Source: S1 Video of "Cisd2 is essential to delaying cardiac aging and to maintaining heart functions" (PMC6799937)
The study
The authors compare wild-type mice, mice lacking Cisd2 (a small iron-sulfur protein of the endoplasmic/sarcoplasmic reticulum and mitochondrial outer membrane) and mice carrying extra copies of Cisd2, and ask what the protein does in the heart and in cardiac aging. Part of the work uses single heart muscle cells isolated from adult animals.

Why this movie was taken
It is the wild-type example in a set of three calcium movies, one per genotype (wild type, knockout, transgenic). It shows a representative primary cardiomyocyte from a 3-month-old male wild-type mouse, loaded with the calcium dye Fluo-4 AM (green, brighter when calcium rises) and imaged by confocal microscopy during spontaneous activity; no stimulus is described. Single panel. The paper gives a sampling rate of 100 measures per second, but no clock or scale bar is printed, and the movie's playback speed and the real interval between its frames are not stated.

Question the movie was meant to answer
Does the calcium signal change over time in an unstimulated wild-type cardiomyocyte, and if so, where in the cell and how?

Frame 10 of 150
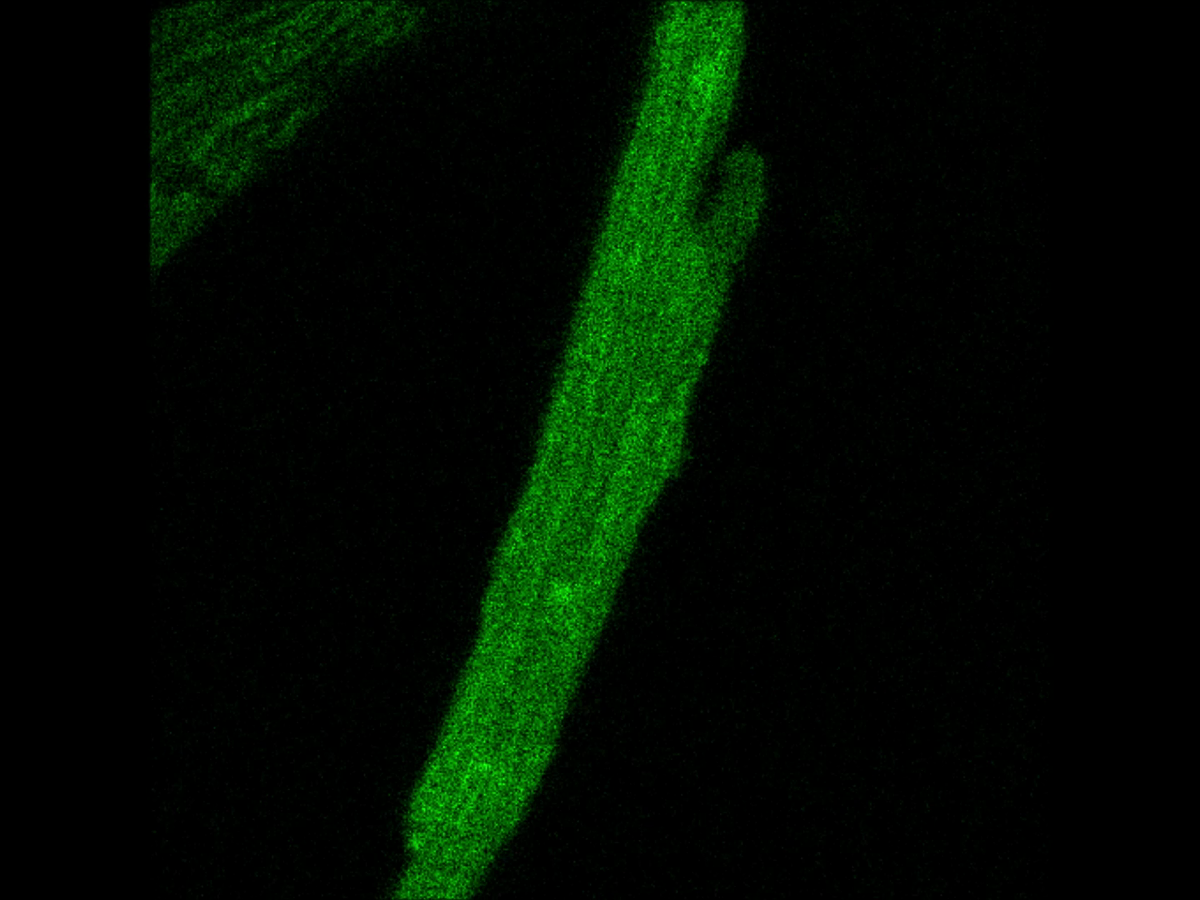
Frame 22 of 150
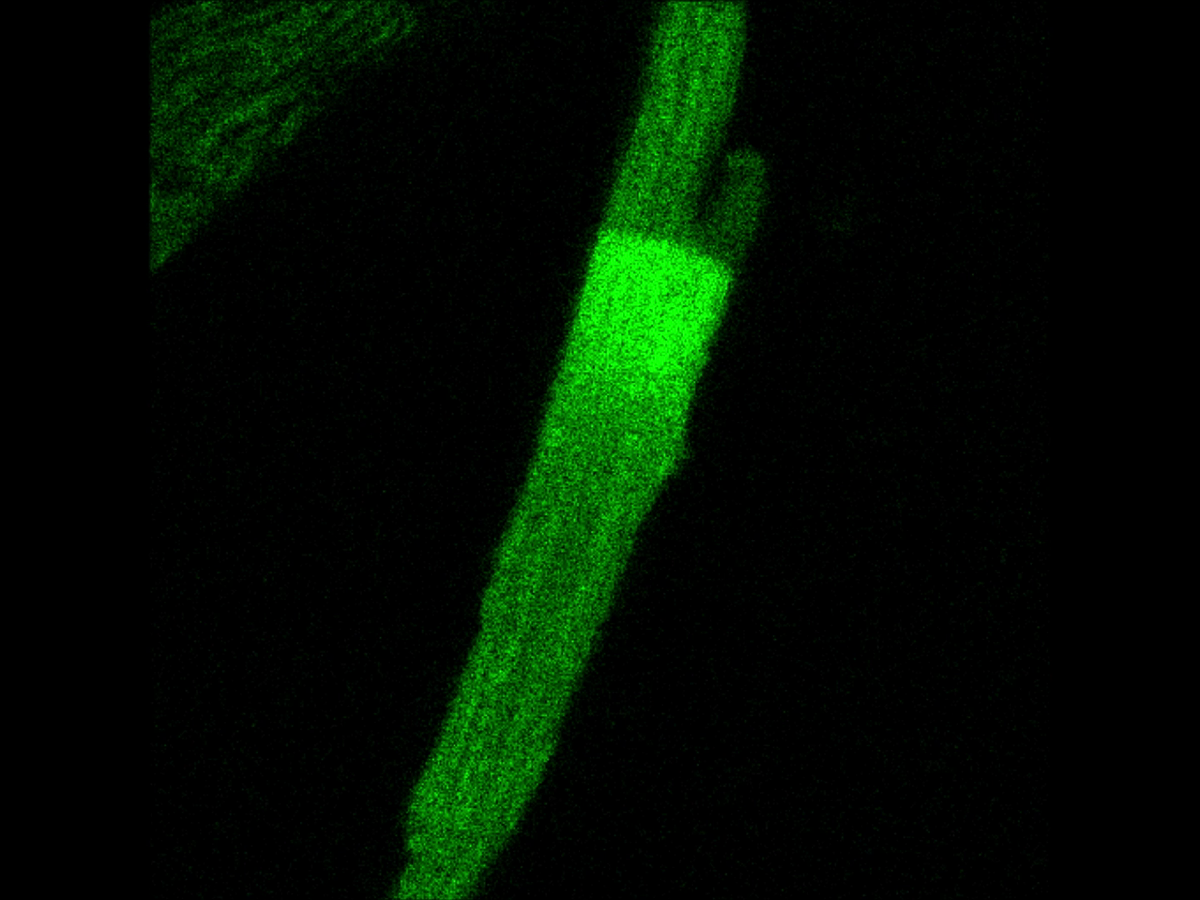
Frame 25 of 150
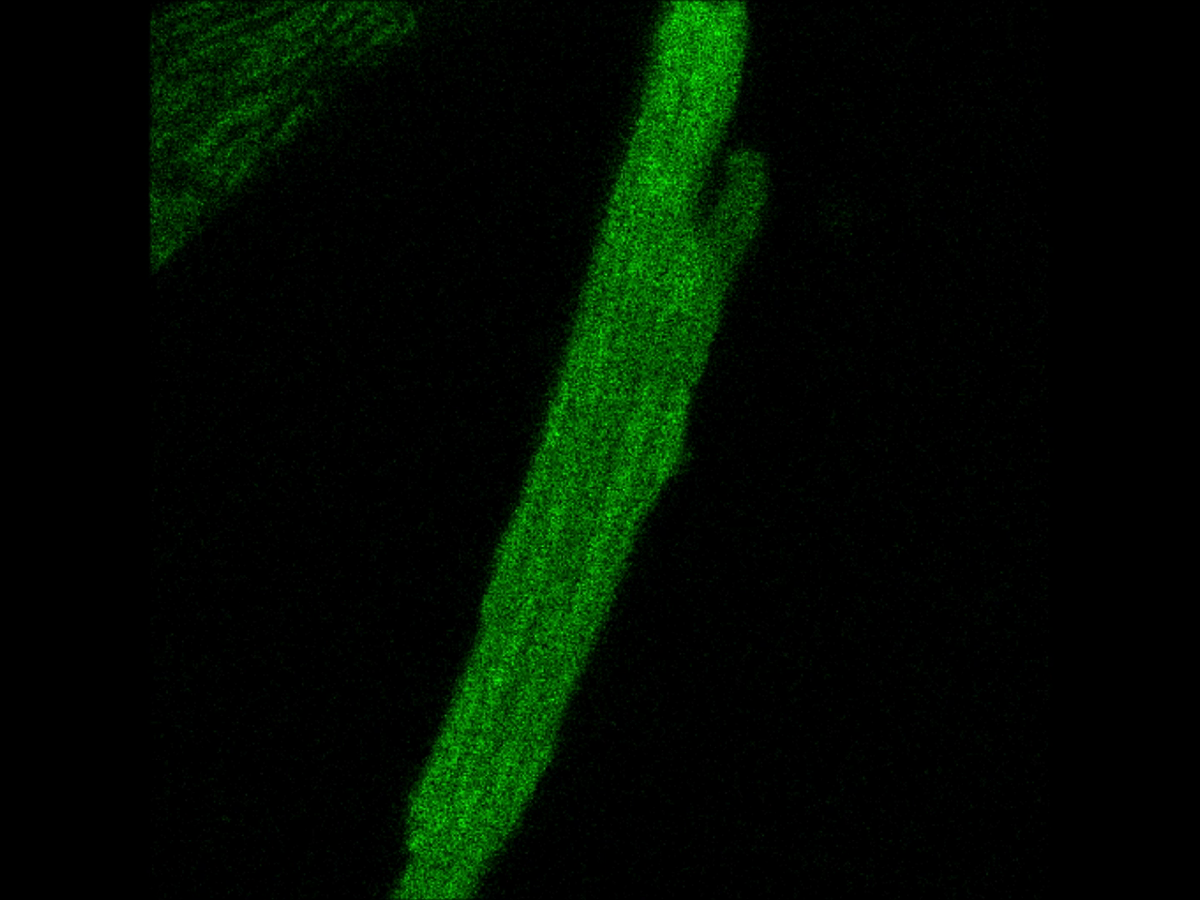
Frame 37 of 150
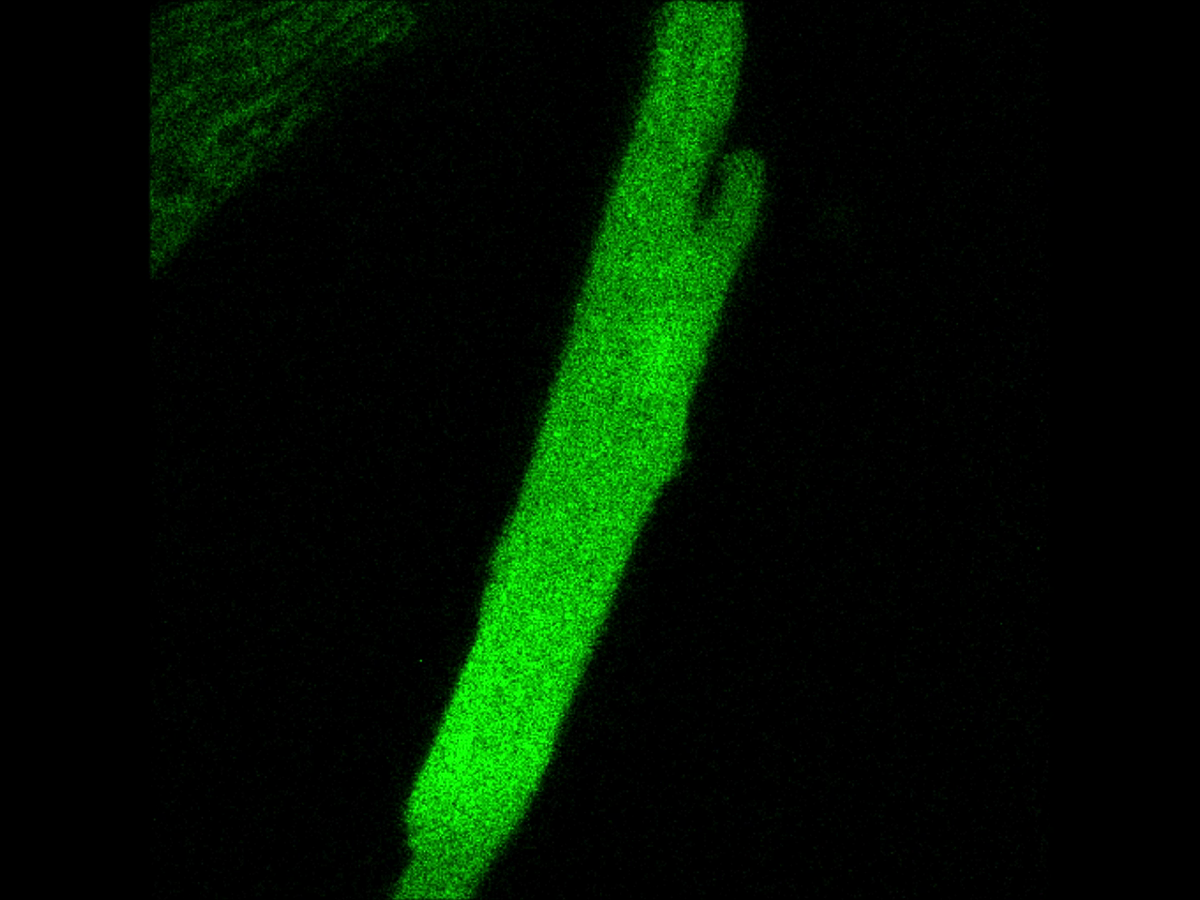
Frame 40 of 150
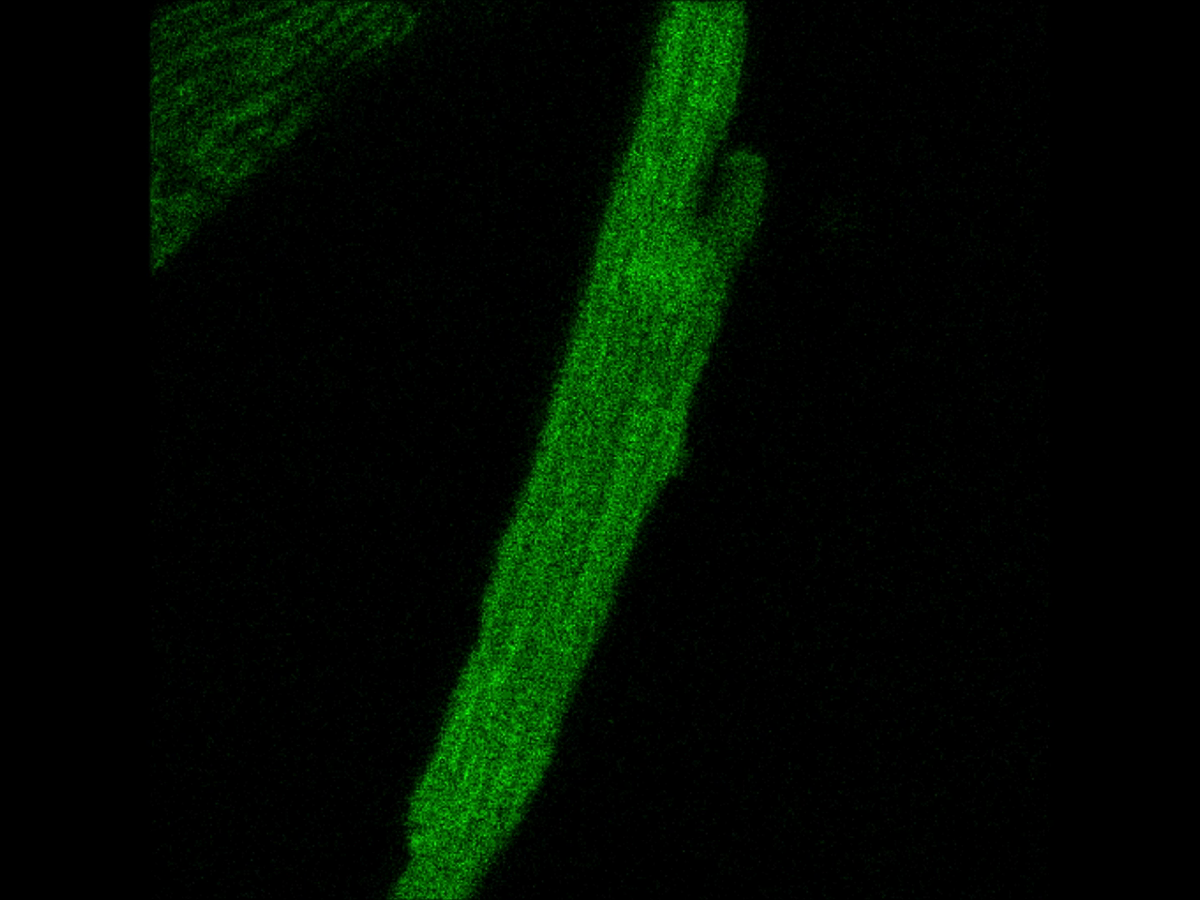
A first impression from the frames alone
Waves look short in one direction and cell-long in the other, perhaps because the confocal scan runs with some waves and against others. Seen: releases read as moving toward the branch look like short bands (frames 22, 139). Those moving away look very long (7, 127) or fill the cell with a slope rising toward the unbranched end (37, 52, 67, 85, 97, 112). Known: a raster scan builds an image row by row, so a wave moving with the scan is stretched and one moving against it is compressed. Inference: if wave and scan speeds are comparable and the scan runs from the branched end, ordinary waves starting near the branch would be sampled soon after the front at every row. They would look nearly synchronous and brightest where the scan catches up with the front. This could turn the recurring slope and the apparent whole-cell transients into one kind of wave caught at different delays. It would also remove the need for regional differences in store or SERCA.

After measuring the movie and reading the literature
Microscope's row scan stretches or squashes calcium waves
In this one heart-cell movie, calcium waves moving one way look like short bands and those moving the other way look cell-long, and the shapes of the wave fronts indicate that most of this difference comes from the microscope reading each picture row by row at a speed close to that of the wave.

A resting heart muscle cell can release calcium as a wave that sweeps along it. In this wild-type movie the waves look like short bands when they head for the branched end and like long bright columns or cell-wide slopes when they head away. The first reader proposed that row-by-row scanning makes the difference. The cause cannot be tested directly, because there is no scan metadata and no recording with the scan reversed. The shapes in the pixels support it.

The file holds 50 real images. All three complete bands moving toward the branch have short tails, 78-87 rows. Both images with a visible front moving away are bright over 600-700 rows, with fronts 3.7 times wider. In six further images the direction away from the branch is inferred; five have slopes of about 380-740 rows.

Length alone could mean truly faster waves one way. Front shape is the better test. Three of four fronts toward the branch are flattened toward the image rows, and both fronts away are steepened; the fourth is ambiguous. In the transgenic cell, 12 of 12 measurable fronts running down-left rotate one way and two running up-right rotate the other way. A top-to-bottom scan predicts this reversal. A speed difference alone, or a fixed oblique front, does not.

With k as wave speed over scan speed, all eight images of waves moving with the scan fit at k 0.54-0.80, and none fits as well with the scan reversed. The band's 367-row step gives k 0.69 if there is no pause between images, less if there is. At such values a wave moving with the scan is drawn several times longer than one moving against it, so the recurring slope needs no regional difference in store or pump, although small ones remain possible. Frames 142-144 then look like two waves meeting.

Several measurements count against a simple version. Front tilt gives inconsistent k, and in the transgenic cell it falls with distance down the cell, so fronts are also curved, oblique or changing speed. Two of eight knockout fronts tilt the wrong way, and the nearly horizontal knockout edges could be cell-wide transients cut by the scan. The brightest images are clipped. The length contrast was tested in one cell only.

The paper reports amplitude and time traces, not direction or scan timing. The same formula is published for red blood cells in line-scans (PMC6610068). This is a well-supported but inferred imaging artefact: a caution against reading direction, wave length or synchrony from this movie, not new biology.

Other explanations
1. Truly faster waves away from the branch, no scan effect: would give the same stretched profiles (inference), but predicts no tilt reversal, against checks. A smaller real speed difference on top is not excluded. About 7% as main cause.
2. Regional store or SERCA difference causing the slope: up bands peak at similar F/F0 (about 2.2-2.3) at rows ~660 and ~320, against a fixed gradient. But fitted amplitudes of the slope and whole-cell images vary from 0.38 to 0.97, so event amplitude may vary and small regional differences are not excluded. About 4%.
3. Near-synchronous cell-wide transients cut by the scan into horizontal edges: open for KO, whose edges are nearly horizontal and followed by a raised next image. Against in WT: up slopes exclude zero, bands step 367 and about 357 rows, and slope images are brightest where scanned last, opposite to a decaying synchronous transient. About 4%.
4. Intrinsically oblique or curved fronts: contributes (scatter and TG trend), but a fixed obliquity does not reverse with direction.
5. Symmetric snapshot: rms 0.13-0.90 against 0.03-0.10; rejected, though it assumes equal length both ways.
6. Duplicates, clipping: duplicates removed; clipping flattens plateaus but cannot explain dim slope images or tilt.

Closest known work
PMC6610068 (opened, passages): nearest. Scanner motion distorts red blood cells in line-scans: apparent size = D x Vscan/(Vscan - V), longer with the scan, shorter against it. Same formula and effect. Differs: fast-axis line-scan of blood cells, not slow-axis frame scan of cardiac calcium waves. What is left: recognising it in this movie, and the front shear.
PMC4874460 (opened, passages): notes line-scan is usually used in myocytes for time resolution and develops fast 2-D imaging; no direction-dependent wave length in passages read.
PMC5852542 (opened, passages): waves recorded by line-scan at 400 lines/s; no frame-scan distortion in passages read.
PMC9842683 (abstract only): 117.8 um/s waves in rat myocytes; our movie has no scale, so no speed comparison was made.

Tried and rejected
Symmetric snapshot and reversed scan: both fit worse in 8 of 8. Tilt as a speedometer: rejected, k inconsistent and drifts with row in TG. Displacement as a fully independent proof: weakened, depends on dead time. Frames 142-144 as the exit of one upward wave: replaced by a likely collision; tilt could not be measured there. KO as a clean repeat: only 6 of 8. TG up-right edge detector also returned three edges near the lower-left end (images 20, 28, 37; -3, -21, -11 degrees), judged trailing edges, not fronts, and three images with too few points. Nine literature searches found no paper on direction-dependent cardiac wave length in frame scans; titles and abstracts only, so weak evidence of absence.

